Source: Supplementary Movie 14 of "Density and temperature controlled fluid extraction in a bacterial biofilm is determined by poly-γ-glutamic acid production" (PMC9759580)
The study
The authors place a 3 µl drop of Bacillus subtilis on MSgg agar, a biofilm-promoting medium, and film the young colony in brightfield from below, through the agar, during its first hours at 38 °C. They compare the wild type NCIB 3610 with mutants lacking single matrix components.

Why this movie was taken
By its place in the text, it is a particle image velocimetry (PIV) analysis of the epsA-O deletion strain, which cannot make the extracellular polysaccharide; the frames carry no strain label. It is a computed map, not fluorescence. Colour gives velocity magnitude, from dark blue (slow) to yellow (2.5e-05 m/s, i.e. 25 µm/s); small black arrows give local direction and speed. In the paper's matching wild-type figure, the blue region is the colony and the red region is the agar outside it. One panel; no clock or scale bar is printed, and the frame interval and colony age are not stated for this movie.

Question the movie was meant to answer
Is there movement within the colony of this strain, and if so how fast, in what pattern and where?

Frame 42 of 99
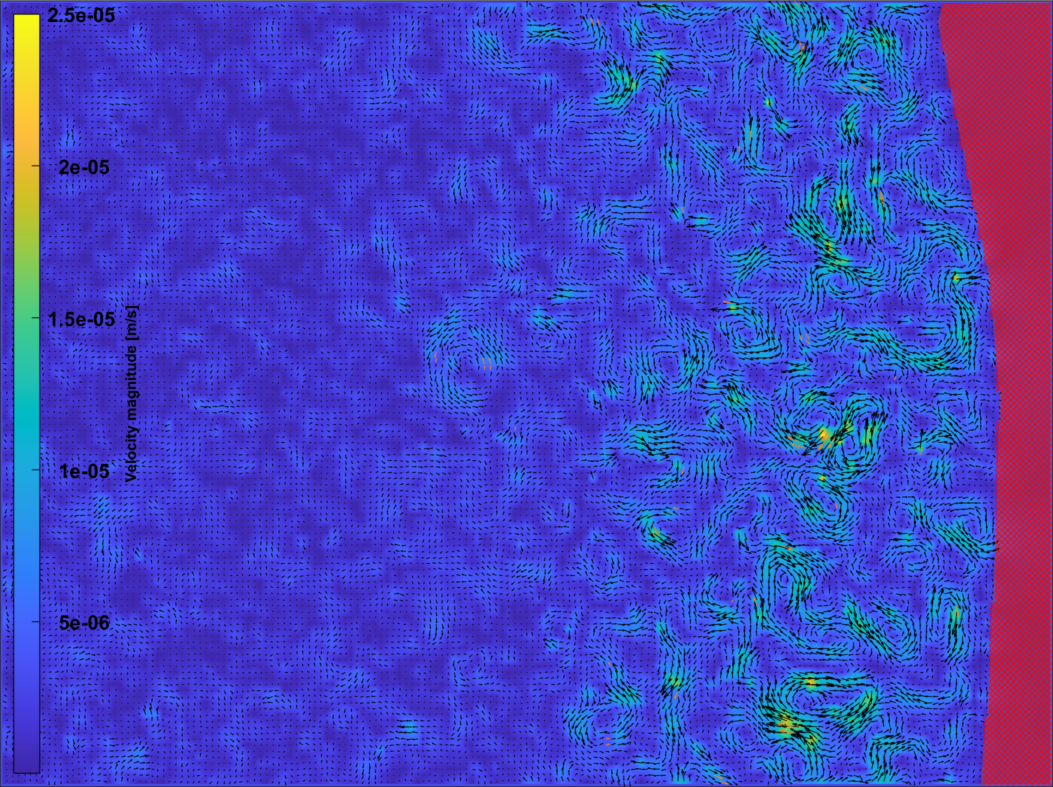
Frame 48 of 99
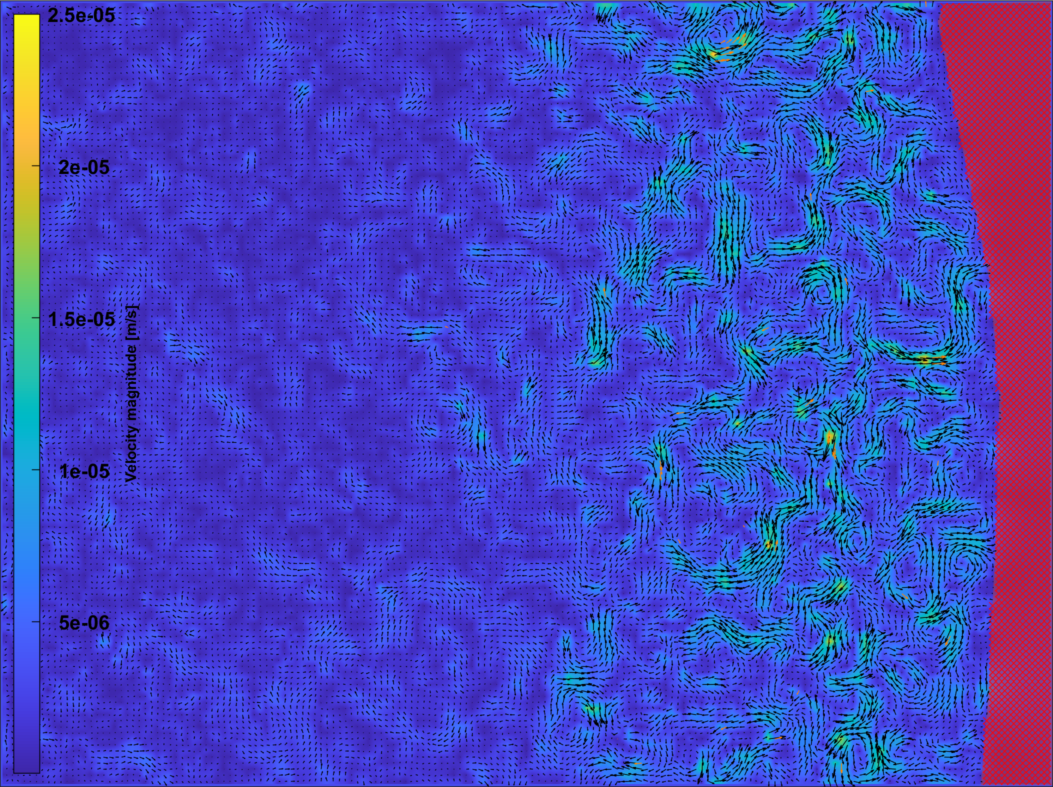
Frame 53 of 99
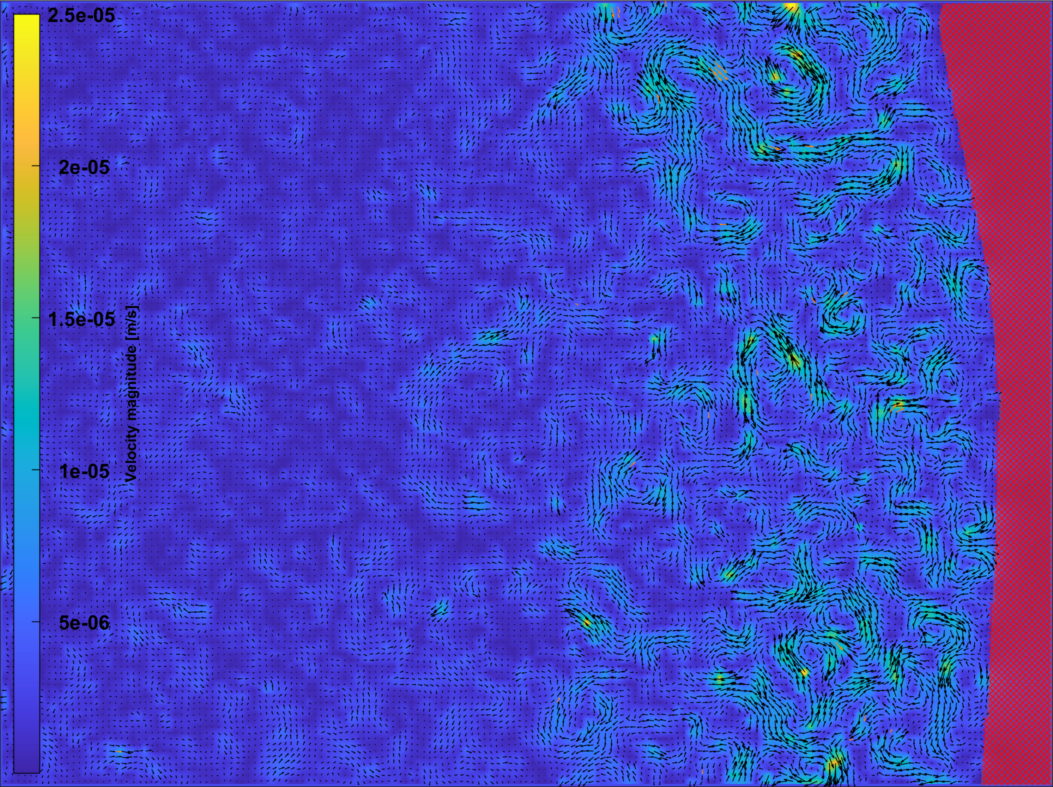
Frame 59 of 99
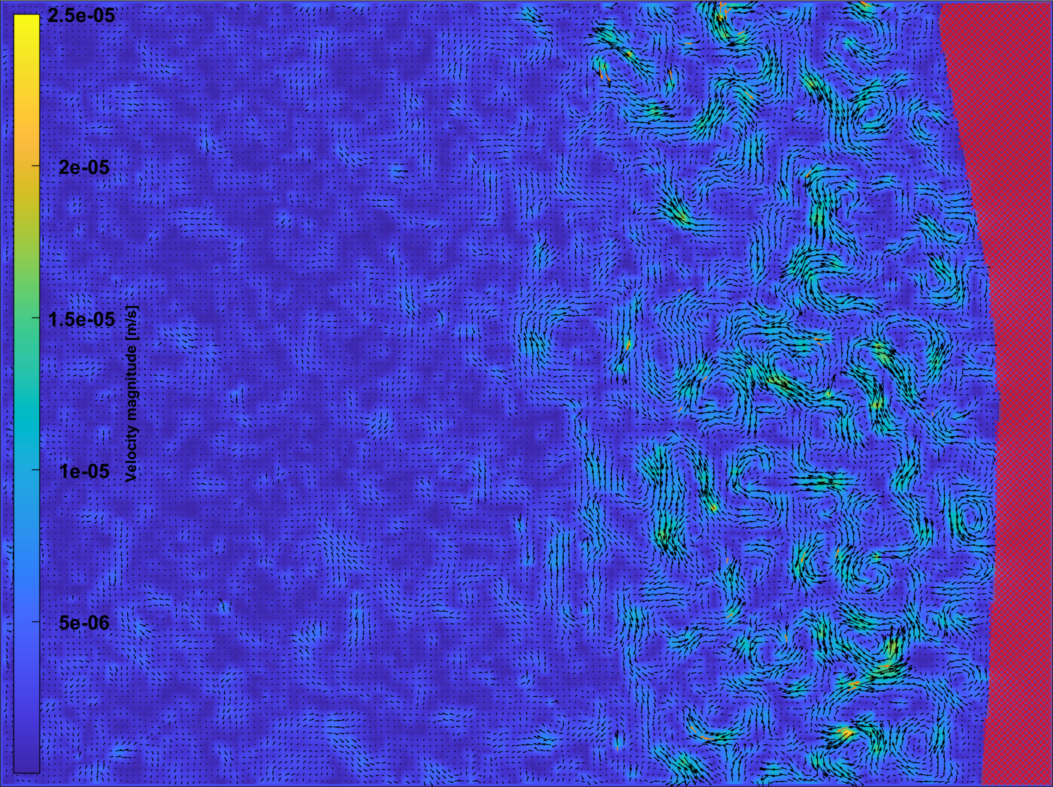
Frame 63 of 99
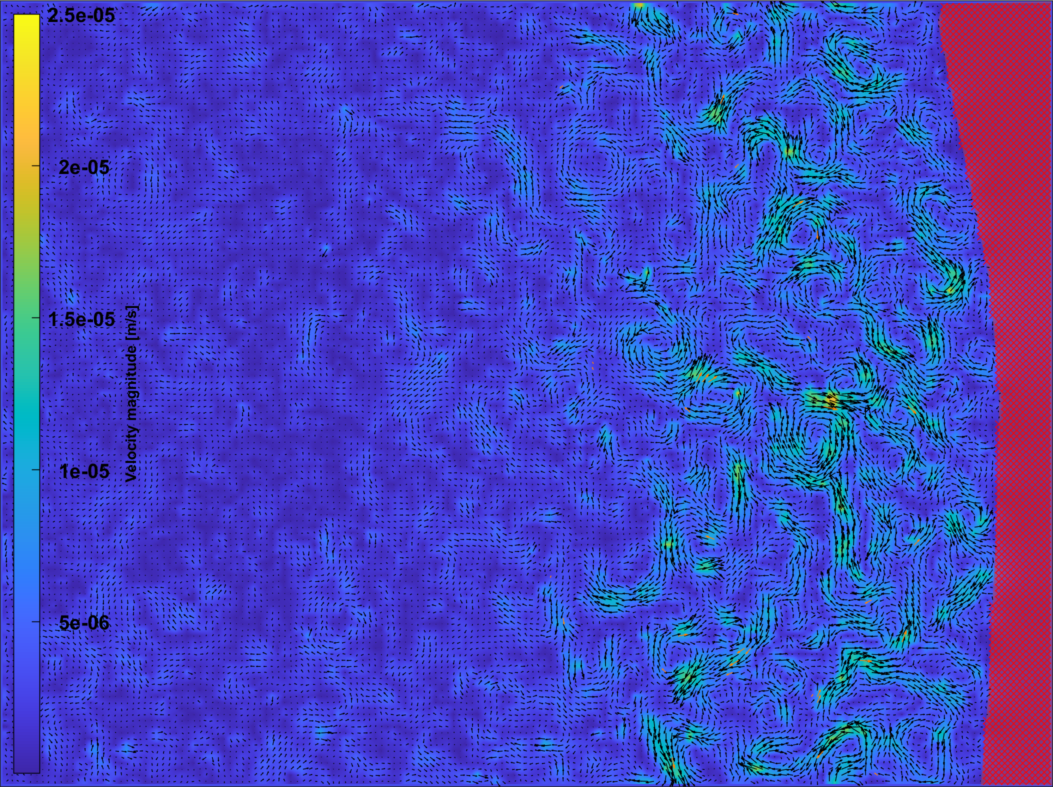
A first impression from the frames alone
The interior stirs repeatedly, perhaps at one preferred site. The weak ring (about frames 38-48), the broad arch (about 52-55) and the last arch (about 97-99) seem to lie in roughly the same part of the interior, with quieter periods between. The notes treat them as separate transient events. Each lasts several frames and is coherent, at about 4-6 µm/s with limbs up to 6-9, so tracking noise is unlikely. If the site really recurs, the inner layer has a lasting local difference: a pocket of motile cells among chained ones, a thinner or wetter spot, or a better oxygenated hole. The shared position is my estimate from the contact sheets, and three events could coincide by chance.

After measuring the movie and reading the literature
Inner swirls are real; no preferred site shown
Behind the churning rim of one Bacillus subtilis colony filmed for ten seconds, short-lived swirls do reach the quieter interior, but only 9 of 48 strong bursts fell near the suggested spot, about what chance gives.

The claim was that the quiet interior of an epsA-O colony stirs repeatedly at one spot about 450-500 µm behind the edge. The test it most needs, minutes of film at that spot, cannot be run: this is one field filmed for about ten seconds. Within that limit the stirring is real and the preferred spot is not shown.

Movie 14 matches the raw recording in Movie 13, at 10 frames per second. I tracked the raw film independently and recovered the published interior map (r = 0.91, falling to 0.63 one frame off). All three named episodes are real motion, peaking at 6.5-7.9 µm/s, and two-frame displacements agree with summed single-frame ones.

The ring (frames 35-49) and arch (50-55) almost touch, so the recurrence is two bouts, one at 4-5.5 s and one in the last half-second. Centres differ by about 50 µm. The spot lies only about 54 µm behind the active-zone contour, which bulges inward there, and the arch runs into the active zone. Velocity memory fades within 0.8 s, as in the active zone.

Strong events near the site numbered 9 of 48 against 9.4 expected, and 6 of 30 against 4.9 deeper in. A shift test gave p = 0.25-0.47. The site ranked 72nd, 7th and 12th of 89 positions in successive thirds. One extra ring pasted there would have given p = 0.009, so a strong recurrence would show; a weak bias would not.

Some results go the other way. The site has the highest official mean speed at its depth, z = 2.42 in one band, an excess of excursions at 2.6 µm/s that vanishes at 2.8 and 3.0, and similar flow at frames 54 and 98 (0.41). The interior is also not uniform: a lower patch holds 15 of 30 deep events, though it was found post hoc. The wild-type PIV keeps its active places, a loose control because its quiet area does so too.

The paper already describes these vortices as active turbulence in fluid advancing from the edge, plots only pooled speeds for this strain, and does not discuss recurrence in what I read. Shifting borders between moving and stationary cells are known in B. subtilis swarms.

My reading, about 80% likely: ordinary border swirls overlapping by chance. A forming finger of the front is the best rival (about 13%). Chaining, wetness and oxygen are untested.

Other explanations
(1) Inward bulge or forming finger of the fluid front, giving a mild lasting excess at that height: about 13%. For: contour bulge, highest official mean there, fingers in Fig. 3. Against: below average in the first third (rank 72 and 57 of 89). Whether a finger forms there later is untested.
(2) Lasting interior pocket (motile cells among chains, thin or wet spot, oxygen): about 6%. Untested; 10 s without reporter or thickness data cannot separate or exclude these.
(3) Tracking or optical artefact at the site: about 1%. Against: independent PIV r 0.91, lag-2 agreement, static contrast z 0.13 and brightness z 0.64.
(4) Stage drift: under 1%; field-mean motion about 0.07 µm/s.

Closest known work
PMC9759580 (source; text read, figures opened as listed): same field, same vortices, described as active turbulence in fluid advancing inward; no test of recurrence at a place. PMC9200279 (opened), the nearest other paper: in B. subtilis swarms, moving cells coexist with stationary aggregates whose borders shift as cells enter and leave; same kind of moving/quiet border, but in swarming colonies, and its non-biofilm mutant lacks large aggregates. PMC7963483 (passages opened): transient jams and localised multilayer islands near kanamycin. PMC4613199 (abstract only): fluid-film flow maps in a swarm colony. Left as new: only the negative result that a preferred site is not shown in this film.

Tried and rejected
Colour-map inversion of Movie 14 and independent PIV of Movie 13; fixed-depth and front-relative profiles (front-relative site rank 11 of 47, fixed-depth 4 of 47); block circular-shift null; event clustering at three thresholds (maximum-cluster p 0.49, 0.52, 0.069); excursion counts; thirds and split-half tests; injection; lag-2 check; static contrast. Discarded: the "eps active" persistence in a check (0.61-0.72), because by my reading its mask did not exclude the colour bar; the a check mask, which excluded most of it, gave 0.19; I did not rerun it. WT persistence (0.57-0.80) is a loose positive control only, since WT quiet colony gives 0.84-0.88, possibly a fixed tracking floor. Deep-interior velocity memory (0.61 at 12 frames) was not pursued. Not run: the same tests on Movie 2, and any longer recording.

